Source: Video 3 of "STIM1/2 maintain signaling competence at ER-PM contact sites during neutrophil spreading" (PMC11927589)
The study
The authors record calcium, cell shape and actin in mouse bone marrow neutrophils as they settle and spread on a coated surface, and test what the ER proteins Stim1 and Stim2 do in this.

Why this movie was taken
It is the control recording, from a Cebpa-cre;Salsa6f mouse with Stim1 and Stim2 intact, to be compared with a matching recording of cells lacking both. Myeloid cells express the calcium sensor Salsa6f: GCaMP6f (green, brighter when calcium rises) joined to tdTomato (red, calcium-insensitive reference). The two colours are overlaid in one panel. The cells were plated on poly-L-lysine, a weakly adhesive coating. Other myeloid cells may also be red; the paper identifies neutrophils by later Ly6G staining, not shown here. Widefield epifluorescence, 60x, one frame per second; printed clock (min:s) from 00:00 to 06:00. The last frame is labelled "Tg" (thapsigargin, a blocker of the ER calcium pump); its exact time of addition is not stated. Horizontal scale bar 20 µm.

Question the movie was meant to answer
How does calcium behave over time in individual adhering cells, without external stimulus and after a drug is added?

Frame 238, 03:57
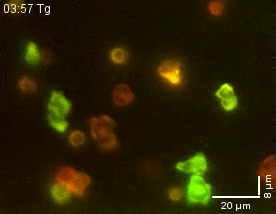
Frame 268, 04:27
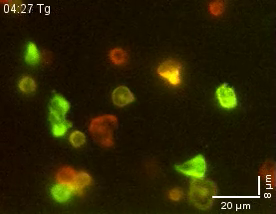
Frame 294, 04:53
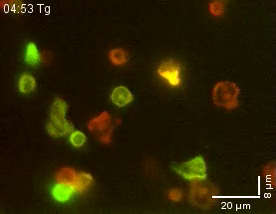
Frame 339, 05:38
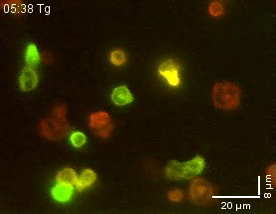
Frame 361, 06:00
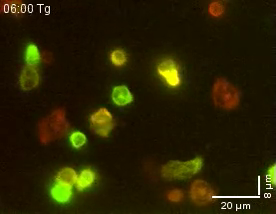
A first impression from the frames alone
Three cells broaden as their long calcium elevation ends. Seen: the stack's lower cell becomes a broad disc as calcium falls (04:06 to 04:27), the far-right cell broadens (04:37 to 04:53), and the two-lobed cell's lower part flattens (04:37 to 05:08). The three falls come at different times, yet each coincides with broadening. The far-right cell was also broad when silent (00:00-00:41) and compact during spiking (from about 01:12). Inference: high calcium may hold cells contracted through myosin, and its fall may release spreading. Alternatively, flattening could change extrusion or dim the GCaMP6f signal. The central cell is a counterexample, since it compacts while near rest, and the far-right cell narrows again by 06:00 at low calcium.

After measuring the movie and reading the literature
Two white blood cells flatten as calcium falls
In one movie of mouse neutrophils given thapsigargin, two of six tracked cells whose calcium fell spread out, mostly a few seconds behind the fall, while the other four did not clearly follow this order, so no general rule is shown.

Not tested first: nothing here lowers calcium on purpose, images myosin, or supplies many wild-type cells under thapsigargin, so cause and mechanism stay open.

Neutrophils flatten from round cells into thin sheets when they spread, and the source paper argues that calcium signals promote this. The first reader noticed what looks like the reverse: under thapsigargin, three cells broaden as a long calcium elevation ends.

The broadening is real. The far-right cell's tdTomato footprint is steady while calcium is high, then grows 54% (93 to 142 um2) as the green/red ratio falls from 1.79 to 0.27. Total red changes only 6%, so the same material is spread thinner. Seven neighbours change by -5% to +8% and the optics are stable then. In the two-lobed cell area rises 13% and the lower lobe about doubles. In both, half-fall of calcium precedes half-rise of area by 6-7 s. A six-fold ratio fall against a fused red reference rules out dimming by thinning.

Parts of the description fail. The lower stack cell's right edge advances about 6 px at full plateau, before its fall at frame 250; a focus jump and the scale bar limit the rest. The two-lobed cell's lower lobe also starts growing before its fall. The far-right cell keeps its area to 06:00, and its early shrinkage precedes its first spike.

As a rule it does not hold: 2 of 6 tracked falls follow the order clearly. The central cell hardly broadens and then compacts at rest, the top cell does not broaden, the upper stack cell grows both before and during its fall, and the lower stack cell moves early. On calcium rises, 2 of 5 other cells contract modestly; the upper stack and left cells enlarge. Cross-correlations share no common lag. No clear repeat appears in 3 of 3 other movies: U73122 cells drift either way, knockout pairs spread through rise and fall, and a Video 1 cell stays round. None is the same experiment.

The paper plots area before the drug (Fig. 4A) and thapsigargin calcium (Fig. 2B) separately, as averages. I found this timing in none of the passages read or figures viewed; Figs S1F and S2 were not opened. Eight searches found no direct match.

Verdict: a genuine event in two cells of one movie, calcium leading at half-time, not shown to be general or causal. Next: single-cell lag analysis of the authors' full thapsigargin recordings, then calcium removal during the plateau with and without myosin inhibition.

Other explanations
1) Coincidence with ongoing spreading and crawling. For: 4 of 6 falls do not fit, silent cells drift 10-20%, wild-type area rises in the paper's Fig. 4A. Against: size and timing in the far-right cell. Likelihood 0.45.
2) Reverse or common cause: the transition to spreading, or changed surface for extrusion, ends the elevation. For: stack cell's edge and two-lobed cell's lower lobe move before the fall. Against: area half-rise follows ratio half-fall in two cells. Likelihood 0.15.
3) Flattening merely dims GCaMP6f. Against: the fused red reference is conserved in total while the ratio falls six-fold. Likelihood 0.02.
4) Focus drift or threshold shift. Against for far-right and two-lobed cells: neighbours flat, relative-threshold area also rises. It may contribute to the stack cell at frame 251. Likelihood 0.03 for the finding as a whole.
5) Small area dips at pre-drug spikes: zero-lag correlation -0.38 to -0.71 in 5 of 7 cells, about zero in 2; dips 0.4-3.9%. Colour-compression crosstalk is not excluded, so not counted as support.

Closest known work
Nearest paper opened: PMC11927589 (the source). Same cells, sensor and tdTomato area; it links calcium signals to more spreading at population level. Left as new: within-cell order of calcium fall and area rise under thapsigargin, in 2 cells.
PMC6471475 (opened, keyword passages only): review of neutrophil shape change; passages returned cover actin pushing and membrane slack, none on calcium fall.
PMC9913253 (not opened, abstract only): thapsigargin/ionomycin calcium rise alters actin contraction and suppresses protrusions in suspended breast tumour cells. Same: high calcium with contraction. Differs: cell type, rise not fall, no spread area.
PMC2797395 (not opened, abstract only): myosin II isoforms in lamellipodia extension. PMC12354650 (not opened, abstract only): calcium oscillation in HL60 cells; no area timing in the abstract.
Calcium-driven rounding of leukocytes and calcium-triggered neutrophil spreading are recalled from memory and were not checked.

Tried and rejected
Raw area for the two-lobed cell (leaked into its neighbour at about frames 302-338; replaced by exclusion). Total area of the lower stack cell (scale bar, neighbour; replaced by radial edges). Edge cell could not be tracked. Derivative cross-correlation, strongest negative value and lag: far-right -0.73 at +2 s, two-lobed -0.50 at +10, small round -0.52 at +5, middle -0.43 at -11, central -0.36 at +14, top -0.37 at +15 (but +0.34 at -3), upper stack -0.36 at +2 (but +0.41 at -7), left mainly positive (+0.44 at +7): no common lag. Tracks in v4/v5 merge touching cells, so are qualitative. v2 not measured: area and calcium share one channel. Eight searches, no direct match.

